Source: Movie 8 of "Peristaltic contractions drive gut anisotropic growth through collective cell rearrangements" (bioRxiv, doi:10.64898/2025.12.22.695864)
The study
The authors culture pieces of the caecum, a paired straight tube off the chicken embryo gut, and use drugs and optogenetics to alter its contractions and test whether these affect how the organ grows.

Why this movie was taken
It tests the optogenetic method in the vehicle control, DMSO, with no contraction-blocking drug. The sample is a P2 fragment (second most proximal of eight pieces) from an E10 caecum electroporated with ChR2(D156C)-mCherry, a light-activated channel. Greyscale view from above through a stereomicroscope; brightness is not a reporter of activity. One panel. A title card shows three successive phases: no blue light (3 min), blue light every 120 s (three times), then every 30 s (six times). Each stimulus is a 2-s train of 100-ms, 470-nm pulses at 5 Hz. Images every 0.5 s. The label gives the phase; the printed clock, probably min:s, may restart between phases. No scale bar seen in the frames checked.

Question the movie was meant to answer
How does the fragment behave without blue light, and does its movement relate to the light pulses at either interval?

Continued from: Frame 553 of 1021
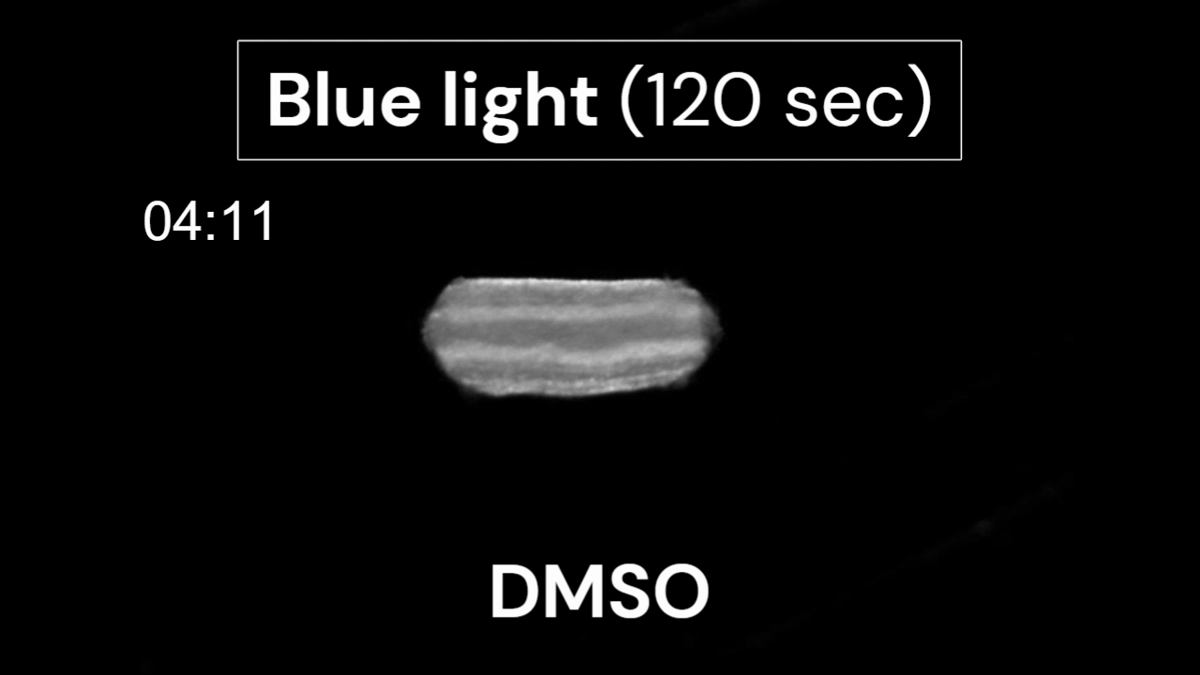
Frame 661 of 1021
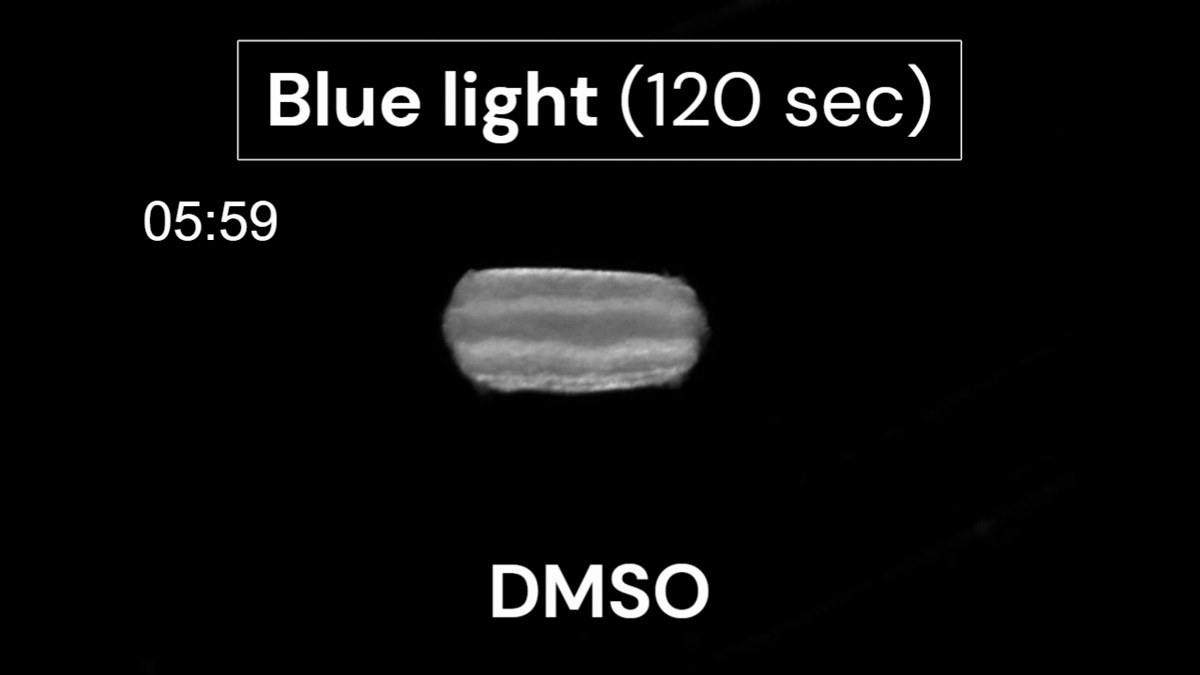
The fragment's muscle relaxes for a third time along almost the same course, so each light-linked contraction ends in full mechanical recovery, with no sign of tone building up across trains. From 04:11 to 05:59 the tube shortens by about 11% and widens by about 5%. Roughly 60% of that shortening is done by 04:29 and about 85% by 05:05, and the drawn-in margin straightens early, as expected when circular squeeze fades.

The inner bands keep a steady curve and no wave travels along the wall, the third such quiet wait. Lingering ChR2(D156C) current could be holding pacemaking down, but run-down of spontaneous firing with time is also possible.

About 5% extra length is left at 04:29, so trains 30 s apart would meet mostly relaxed muscle and would mainly test whether its excitability has recovered.

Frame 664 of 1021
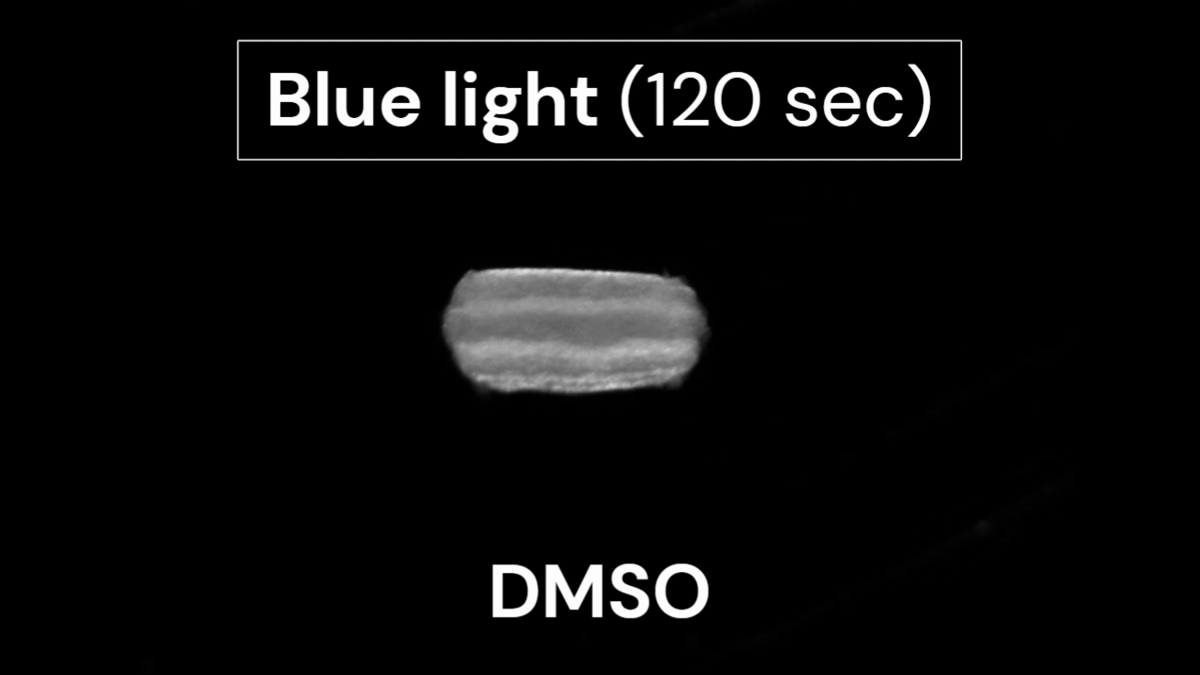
The fragment's muscle stays relaxed as the 120-s phase ends: the tube keeps the length and width it had at 05:59, the inner bands hold their resting curve, and the core tip does not push out. Membrane excitation is probably still below the level needed to open enough L-type channels for a coordinated contraction.

This moment gives a small control. All three planned trains have been delivered, and no light label appears now. The clock is missing, but the tissue's fine brightness keeps fluctuating as before, so the recording runs on and this is about 06:02. A rhythm running by itself at 120 s should already have lengthened the tube by about 8%, as each train did within about a second from rest. Its absence would fit contractions that need the light each time. The evidence is still short, because it covers only a few seconds.

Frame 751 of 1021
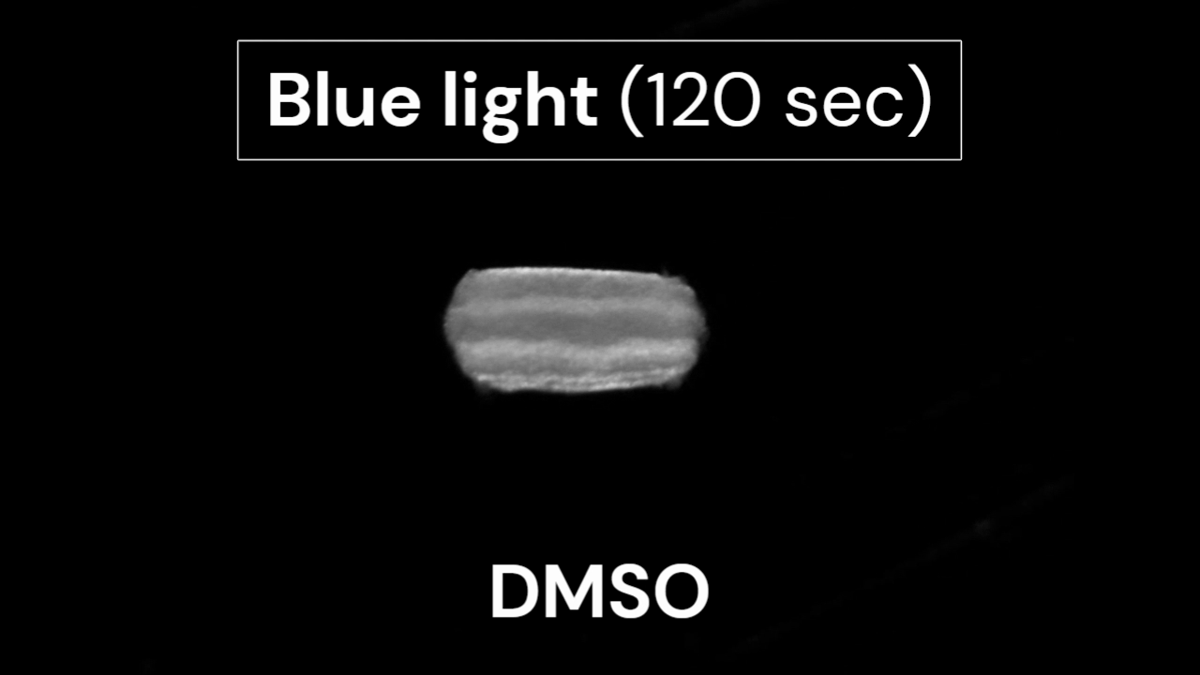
The fragment's muscle stays at rest for a further minute and a half, with no whole-tube contraction and no travelling wave. The tube only goes on settling, shortening by about 1.5% in the slow tail of relaxation; the margins and inner bands keep their resting curve, and the core tip stays in.

The recording is live, at one second per frame, so this is about 07:30, some 90 s past when a fourth train would have fallen. No light label appeared, and no contraction came. That strengthens the small control: the muscle does not carry on a 120-s rhythm by itself, although the label still names that phase.

The spontaneous waves also remain absent about three and a half minutes after the last train, where their earlier spacing would give four or more. With a reported closing time constant near 76 s (PMC10245550), only some 6% of the ChR2(D156C) current should remain. Lingering current is therefore a weaker explanation by now, and a lasting reset or run-down of the pacemaker becomes more plausible.

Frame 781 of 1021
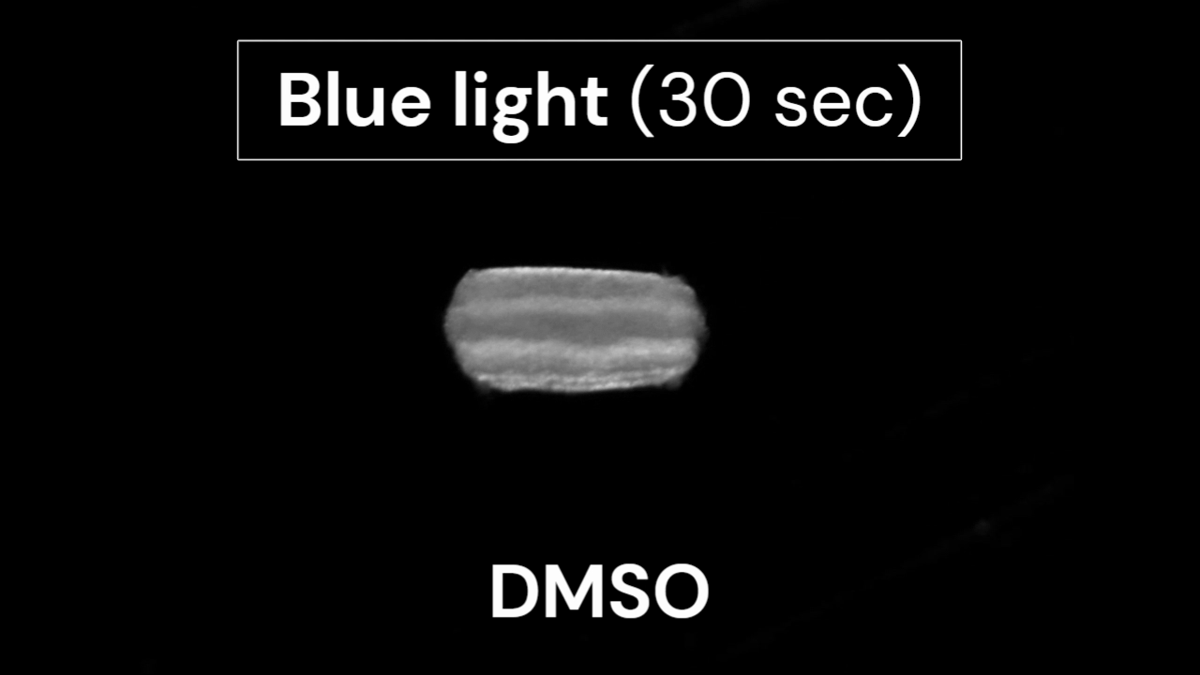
The fragment's muscle stays relaxed after the label changes to the 30-s phase, because no train has yet been given at the shorter interval. Length and width hold, the inner bands and their dip keep the same curve, the core tip stays in, and no light label or wave appears.

About 25 s have passed under the new label in continuous recording, whereas earlier trains lengthened the tube within about a second. Refractoriness is not needed to explain this: the muscle has had about 4 min since the last train, and it responded fully after 2 min.

This extends the light-free control to two minutes beyond the time of a missed 120-s train. The muscle neither repeats the imposed rhythm nor resumes the slow waves it made before any light, so spontaneous peristalsis has been silent for some four minutes. The coming train will meet fully relaxed muscle.

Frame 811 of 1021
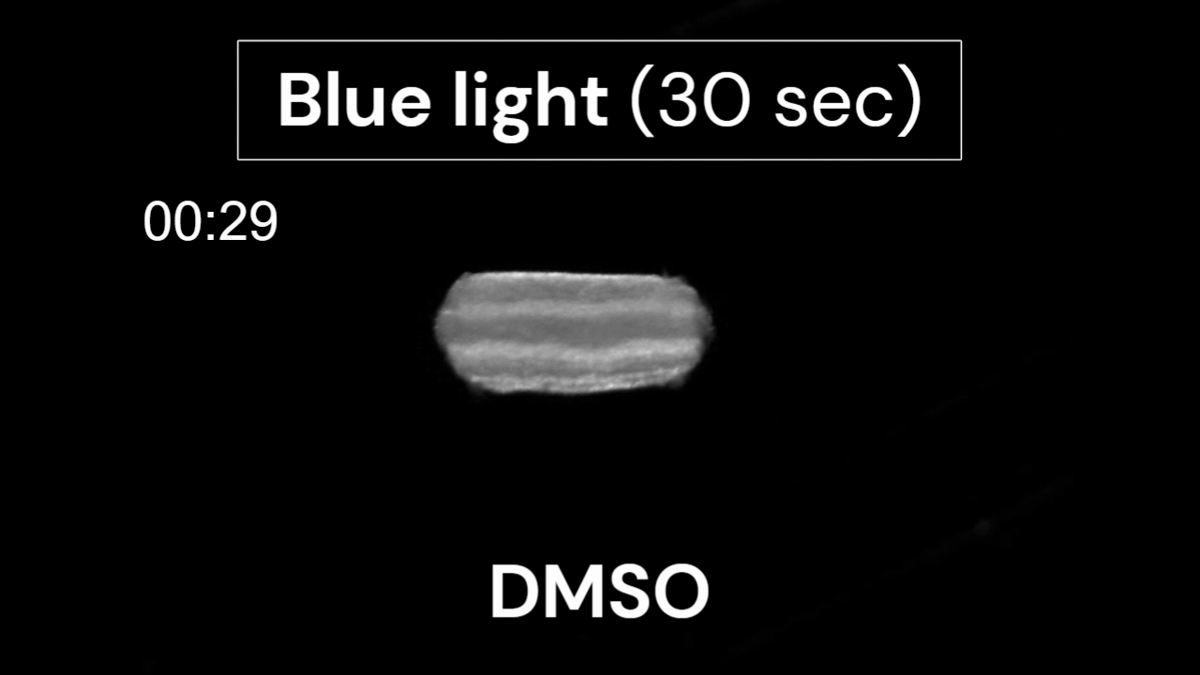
The fragment's muscle answers the first train of the 30-s phase with the same whole-tube contraction as before, so four minutes of rest have neither weakened nor strengthened the ChR2-triggered response. By 00:03 the tube is about 19% longer and 8% narrower, and the core tip pushes out again, as expected when circular muscle squeezes it.

The muscle then relaxes without pausing: extra length falls to about 15% at 00:09, 11% at 00:15 and 6% at 00:29, so roughly 70% of the contraction is undone. This matches the earlier decay, probably calcium clearance and myosin dephosphorylation. Because rest preceded this train, it does not yet test the shorter interval; the next, due near 00:30, will meet muscle with residual tone and probably some lingering ChR2(D156C) current.

The response begins as soon as the light returns, after a long wait in which nothing moved. That contrast is the clearest sign so far that the light, and not an internal clock, sets the timing.

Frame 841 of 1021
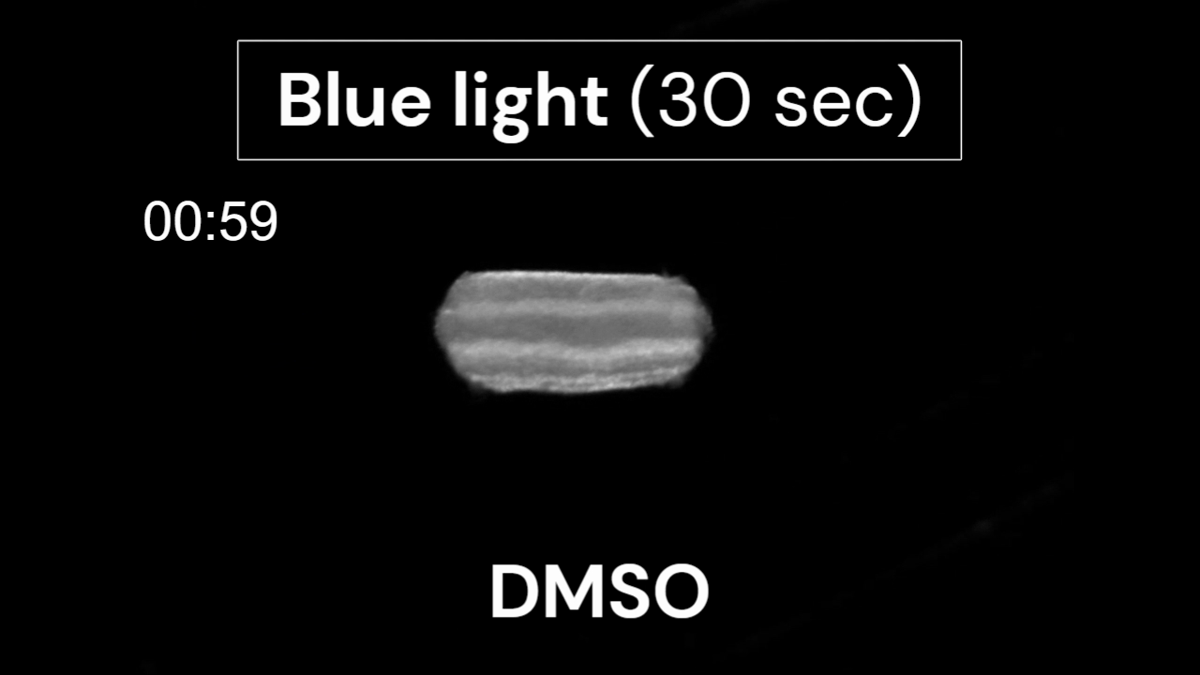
The fragment's muscle contracts as a whole tube again to the second train of this phase, although it had relaxed only about 70% since the first, so 30 s is enough for it to become excitable again. The tube is about 11% longer at 00:33 than at 00:29, which is nearly 18% above rest, slightly below the 19% of the first train.

The start is slower, however. One second into the light label the tube has lengthened by only about 2%, against about 8% from rest. Recruitment may be slower when L-type channels are partly inactivated or residual ChR2 current shunts the membrane, although a small offset between label and exposure could look the same.

Extra length then falls to about 13% at 00:39, 10% at 00:43 and 6% at 00:59, the same residue as at 00:29. Tone therefore has not built up from the first train to the second, which suggests that calcium clearance and myosin dephosphorylation keep pace. The four remaining trains will show whether the response holds.

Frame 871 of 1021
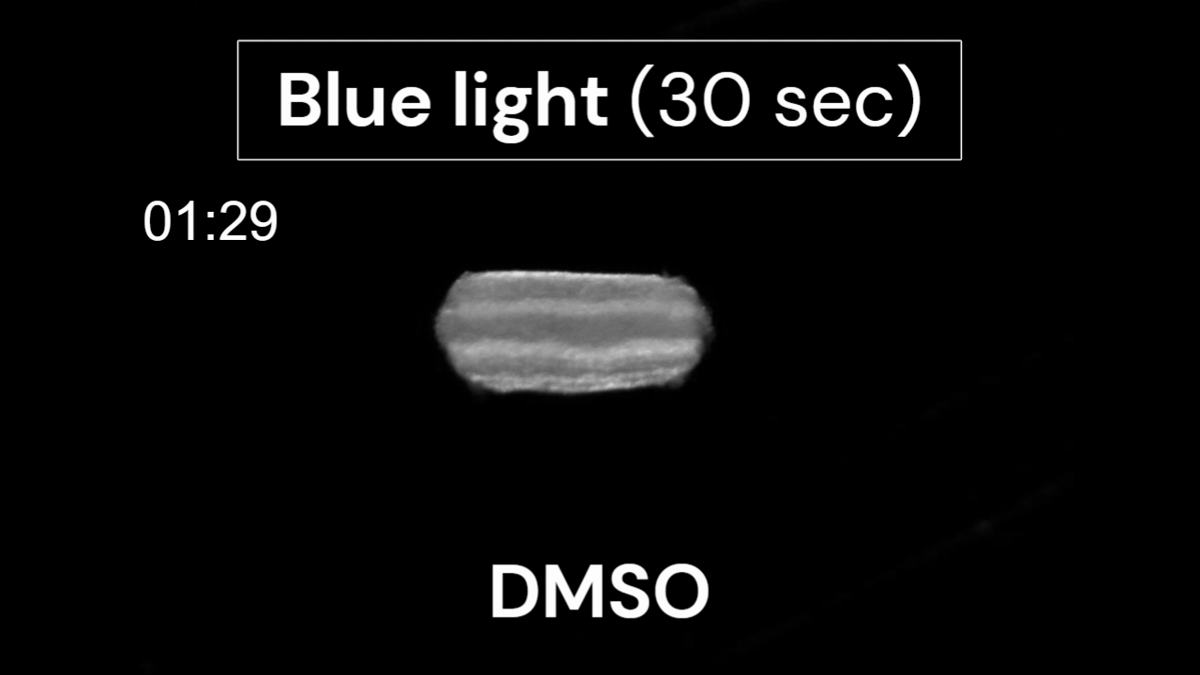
The fragment's muscle contracts as a whole tube to the third train at this interval, so it follows the 30-s light again, but a little less strongly. At 01:03 the tube is about 11% longer than at 00:59, with one margin drawn in. That is about 17% above rest, against 19% and 18% for the first two trains. The start is again slow, with less than 1% lengthening one second into the label.

This contraction starts from about 6% residual length yet ends below the first peak, so successive contractions do not add up. Partial desensitisation of ChR2(D156C) or incomplete recovery of L-type channels could limit calcium entry, or the wall's stiffness could set a ceiling; a ceiling alone would not make the peak fall.

Extra length drops to about 12% at 01:09, 9% at 01:15 and 5% at 01:29. Relaxation is now somewhat further along at each time than after the first train, and the residue has not risen, so calcium clearance and myosin dephosphorylation still keep pace.

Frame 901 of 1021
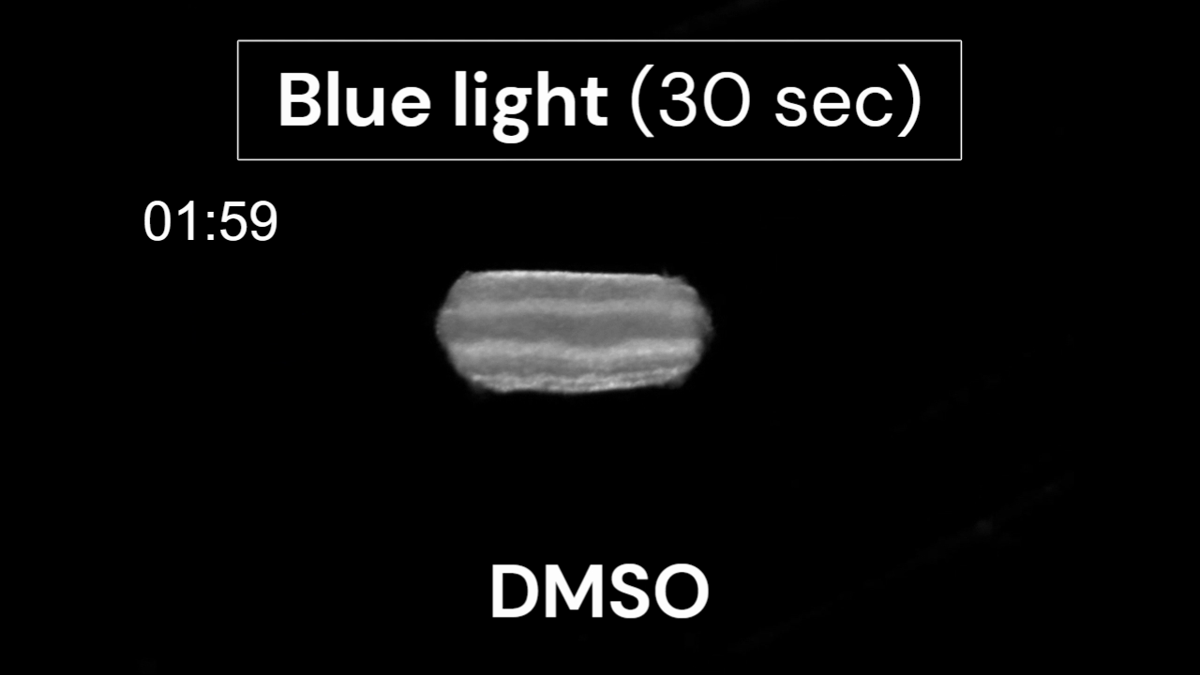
The fragment's muscle follows the fourth 30-s train with another whole-tube contraction, and each one is now slightly smaller than the last. At 01:33 the tube is about 10% longer than at 01:29, or 16% above rest, after 19%, 18% and 17% for the first three trains. One second into the label it has barely lengthened, so the slow start persists.

Extra length above rest then falls to roughly 10% at 01:39, 7% at 01:49 and 5% at 01:59. The residue is no higher than after the earlier trains, so the smaller peaks do not come from muscle that fails to relax; the active contraction itself is weaker or briefer.

Channelrhodopsins often desensitise under repeated light, which would fit this run-down, as would incomplete recovery of L-type channels. Every train still triggers a response, so the remaining current brings coupled muscle to threshold, after which L-type channels probably amplify the signal. No extra contraction or travelling wave interrupts the decay, which keeps these contractions tied to the trains.

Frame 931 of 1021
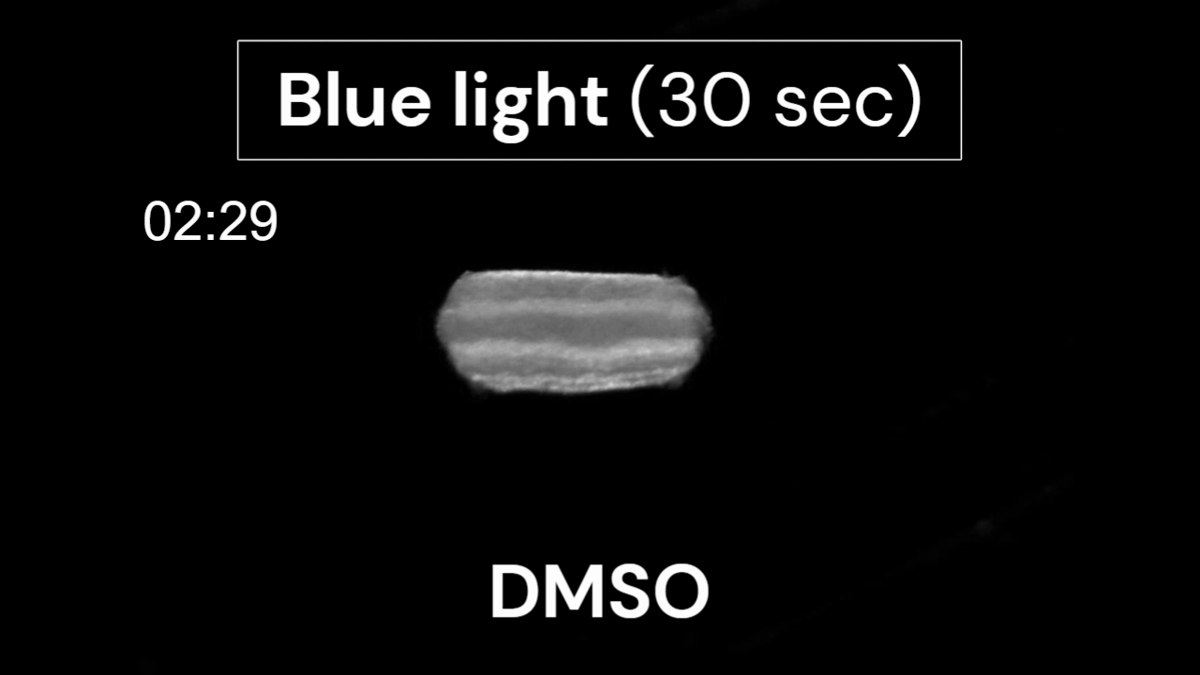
The fragment's muscle contracts as a whole tube to the fifth 30-s train too, so each train still captures it, but the decline continues. At 02:03 the tube is about 10% longer and 5% narrower than at 01:59, with one long margin drawn in, as expected from circular squeeze. That is 15% above rest, the lowest peak so far, and one second into the label there is again almost no lengthening.

Most of the relaxation is over by 02:19, and the tube settles at about 5% above rest by 02:29. Tone is therefore not rising. A peak that falls from train to train while the residue stays low points to less activation each time. Partial ChR2(D156C) desensitisation or incomplete recovery of L-type channels could shorten the calcium rise; tube length cannot separate them. A simple delay of the train behind the label is not enough, because it would leave the tube longer, not shorter, at the later times. The sixth train can test the trend.

